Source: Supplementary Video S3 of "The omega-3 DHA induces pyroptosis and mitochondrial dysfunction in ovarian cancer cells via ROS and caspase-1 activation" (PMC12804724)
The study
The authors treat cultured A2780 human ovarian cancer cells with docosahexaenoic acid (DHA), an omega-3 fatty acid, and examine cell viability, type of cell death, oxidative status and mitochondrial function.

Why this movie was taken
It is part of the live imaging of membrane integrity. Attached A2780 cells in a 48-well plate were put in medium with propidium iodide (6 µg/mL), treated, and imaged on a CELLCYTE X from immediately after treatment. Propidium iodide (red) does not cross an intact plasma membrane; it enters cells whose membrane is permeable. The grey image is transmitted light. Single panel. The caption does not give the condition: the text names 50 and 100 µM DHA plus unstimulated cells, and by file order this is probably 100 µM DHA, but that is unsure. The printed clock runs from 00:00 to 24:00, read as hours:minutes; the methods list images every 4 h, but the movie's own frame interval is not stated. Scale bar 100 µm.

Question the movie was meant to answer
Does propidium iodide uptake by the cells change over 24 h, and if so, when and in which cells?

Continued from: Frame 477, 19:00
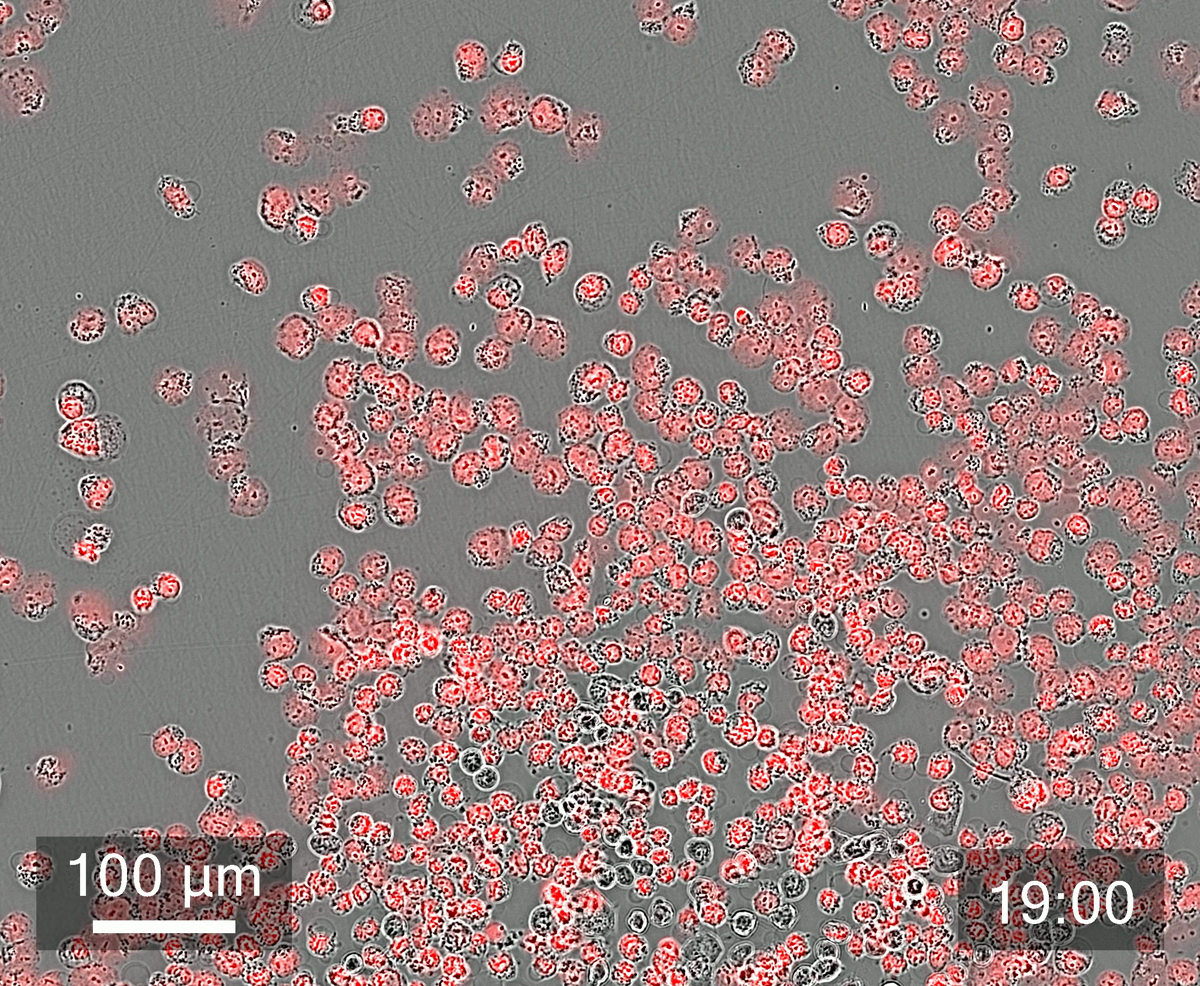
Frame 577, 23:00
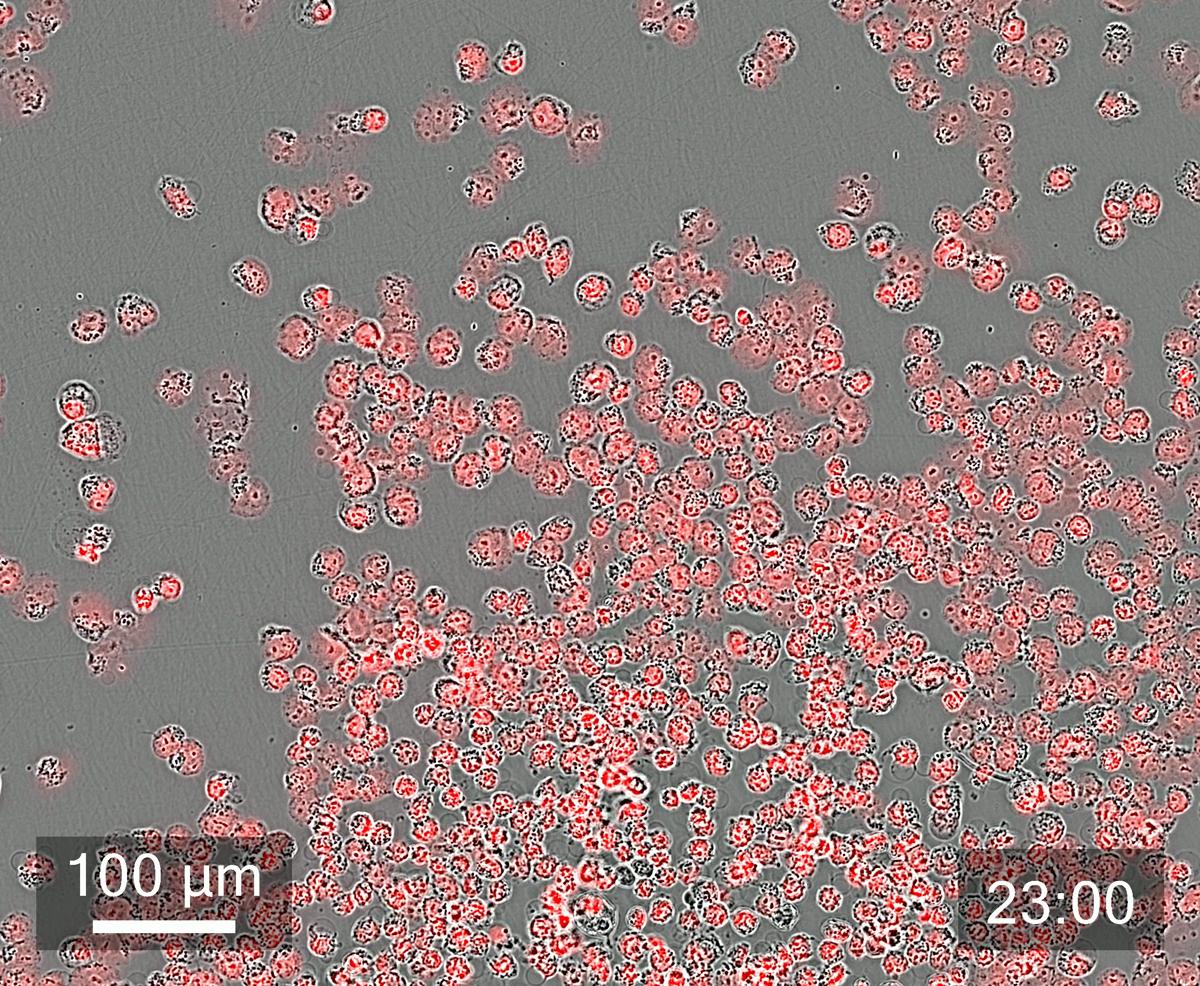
Membrane failure is now essentially complete: the cells in the last pockets deep in the sheet have lost their barrier, mostly by 21:00. Of the two touching holdouts on the left, one stained by 20:00 and the other only by 21:00, so contact again did not make them fail together, while a solitary round cell farther up lasted until about 22:00. An elongated survivor low in the sheet had contracted by 20:00 and later stained, again losing shape before its barrier. No clearly spread, dye-free cell remains; a few dark, rounded or shrunken bodies in the deepest part show little dye, and I cannot tell whether all are intact.

Uptake then levels off from 22:00 to 23:00, probably because almost no intact cells are left rather than because the injury stopped. Older remnants stay in place and show no recovery. A place deep in the sheet therefore postponed death without preventing it, though whether through crowding, cell contacts or lower exposure is unknown. Propidium iodide alone cannot separate ferroptosis from other lytic or secondary death, and attributing this to DHA depends on comparison with untreated cells.

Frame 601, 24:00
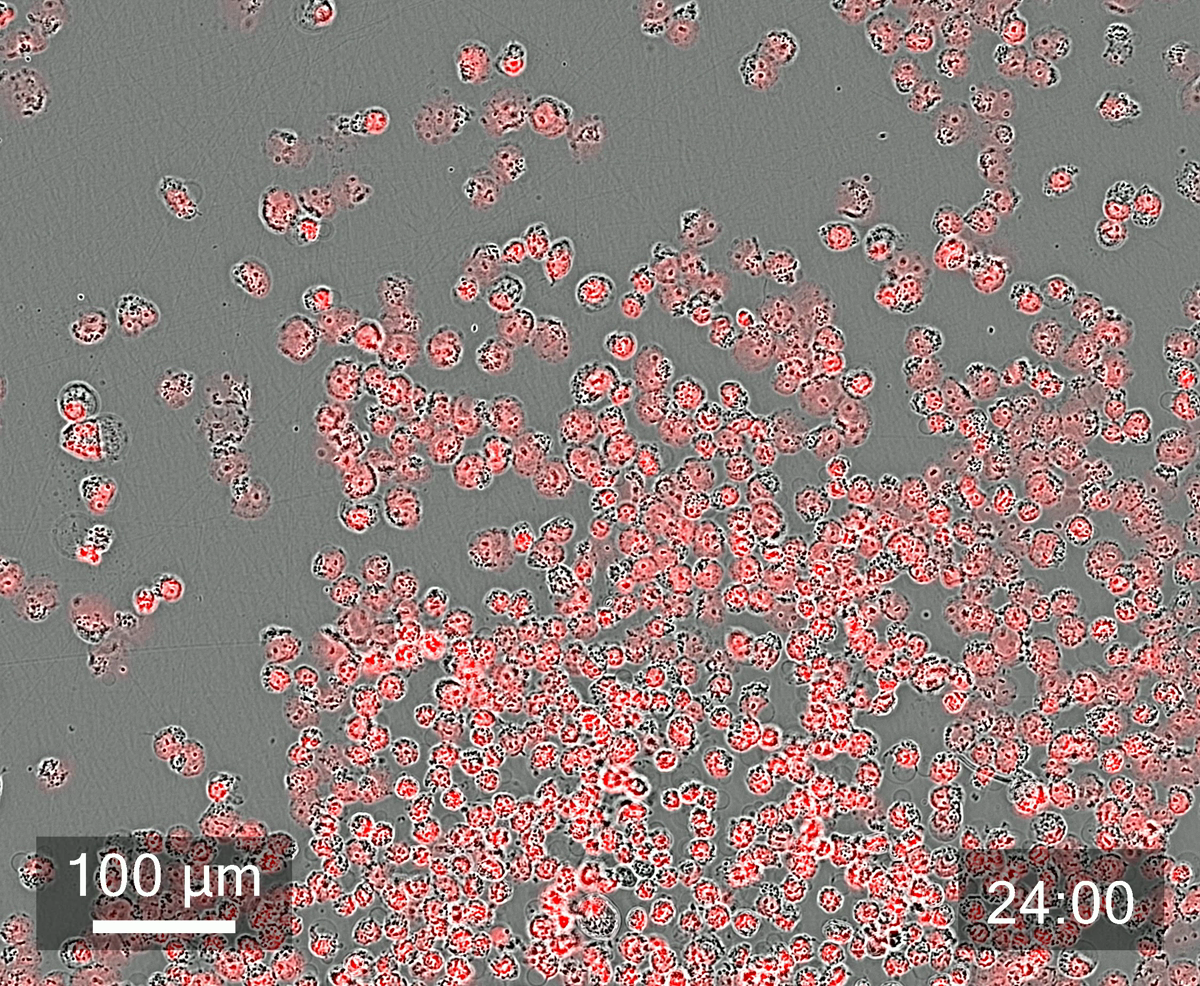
The cells have reached a near-final state: with almost no intact membranes left to fail, new propidium iodide entry in the last hour is down to rare stragglers. One shrunken, granular cell low in the sheet, still dye-free at 23:00, now has a stained nucleus, so at least one of the late dark bodies had kept its barrier until then. Two other dark, weakly stained bodies in the deepest pocket are little changed, and I cannot say whether they are intact. The remaining stained bodies hold their positions and granular outlines, so the plateau fits exhaustion of susceptible cells.

The diffuse signal around many older remnants is fainter, while compact nuclear signal mostly persists. The same remnants have dimmed and rebrightened together from hour to hour since 19:00, so this is most likely imaging rather than nucleic acid loss, and it is not membrane recovery.

Over 24 h, then, uptake rose from a small minority to nearly every cell, earliest in scattered cells and the sheet's outer part and latest in its deep interior, usually after rounding. That sequence shows progressive lytic failure, but neither its molecular pathway nor the dose.

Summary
A2780 cells keep propidium iodide out while their plasma membrane is intact, so its entry marks cells that have lost that barrier. At 00:00 most cells were flat and attached, and only a small minority carried dye. By 02:00 cells were contracting, some blebbing, and new uptake was scattered. Failure accelerated by 05:00 among cells outside the sheet and along its looser margin. By 07:00 it was the majority outcome outside and had reached about half or more of the sheet's upper third, and by 11:00 it was nearly complete in both. The deep interior followed, both along an advancing boundary and at separate points, with roughly half its cells stained by 15:00 and small pockets left at 19:00. Uptake levelled off from 22:00 to 24:00, with rare stragglers. Cells that could be followed usually rounded first, and none regained its barrier. Adhesion and cortical control therefore probably fail before the membrane. Peroxidation of DHA-loaded membranes is a plausible cause, but this movie does not test it.

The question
Yes: uptake rises from a small minority of cells at 00:00 to nearly all by 23:00. Entry peaks between about 05:00 and 08:00, with a median near 06:00 for cells outside the sheet and in its outer part; the deep interior follows mainly between 11:00 and 21:00. The movie answers this clearly for this field. The paper's two companion movies give a comparison: in one, cells stay attached and fill the field with only occasional stained clumps at 24 h; in the other, cells slowly round and about a quarter are stained at 24 h, more in the looser zones. This graded series fits unstimulated cells and two doses, so handling or dye alone is unlikely to explain the death here, but the conditions are unlabelled and each is a single field. The death pathway is not identified; in other cancer lines ferrostatin-1 fully prevented DHA-induced death in one line and only partly in the rest (PMC12078387).

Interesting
Cells deep in the sheet failed many hours later, but local packing did not predict timing in the outer field: scattered cells and the dense upper part of the sheet failed at about the same time. Delay grew with depth from the sheet's edge. Lower fatty acid per cell in the interior, cell contacts or another gradient could explain this; the pattern is clear, the cause unknown. Plate several densities at fixed dose per well and per cell, and disrupt cadherin contacts.

Stained patches grew among neighbours (right margin, 03:00 to 05:00; lower right, 11:00 to 15:00), and near neighbours failed closer in time than locally shuffled timings predict, yet some touching cells failed hours apart. Ferroptosis can spread through membrane contacts (PMC11947162) and as trigger waves at about 5.5 µm/min (PMC11639682); the boundary here advanced at only about 0.5 µm/min, which argues against such a fast wave. Shared vulnerability or exposure remains as likely, and my confidence in propagation is low. Image a lipid peroxidation sensor, and add ferrostatin-1 or an iron chelator.

Rounding preceded uptake by under an hour to more than four, and dark granules became more conspicuous in dye-negative cells by 02:00. The variable lag is well supported; that granules are lipid droplets buffering DHA is a guess, although blocking DGAT-dependent droplets raises ferroptosis sensitivity in fatty-acid-loaded breast cancer cells (PMC13440611). Stain droplets with BODIPY 493/503, block their formation with DGAT inhibitors, and relate droplet load to each cell's lag.

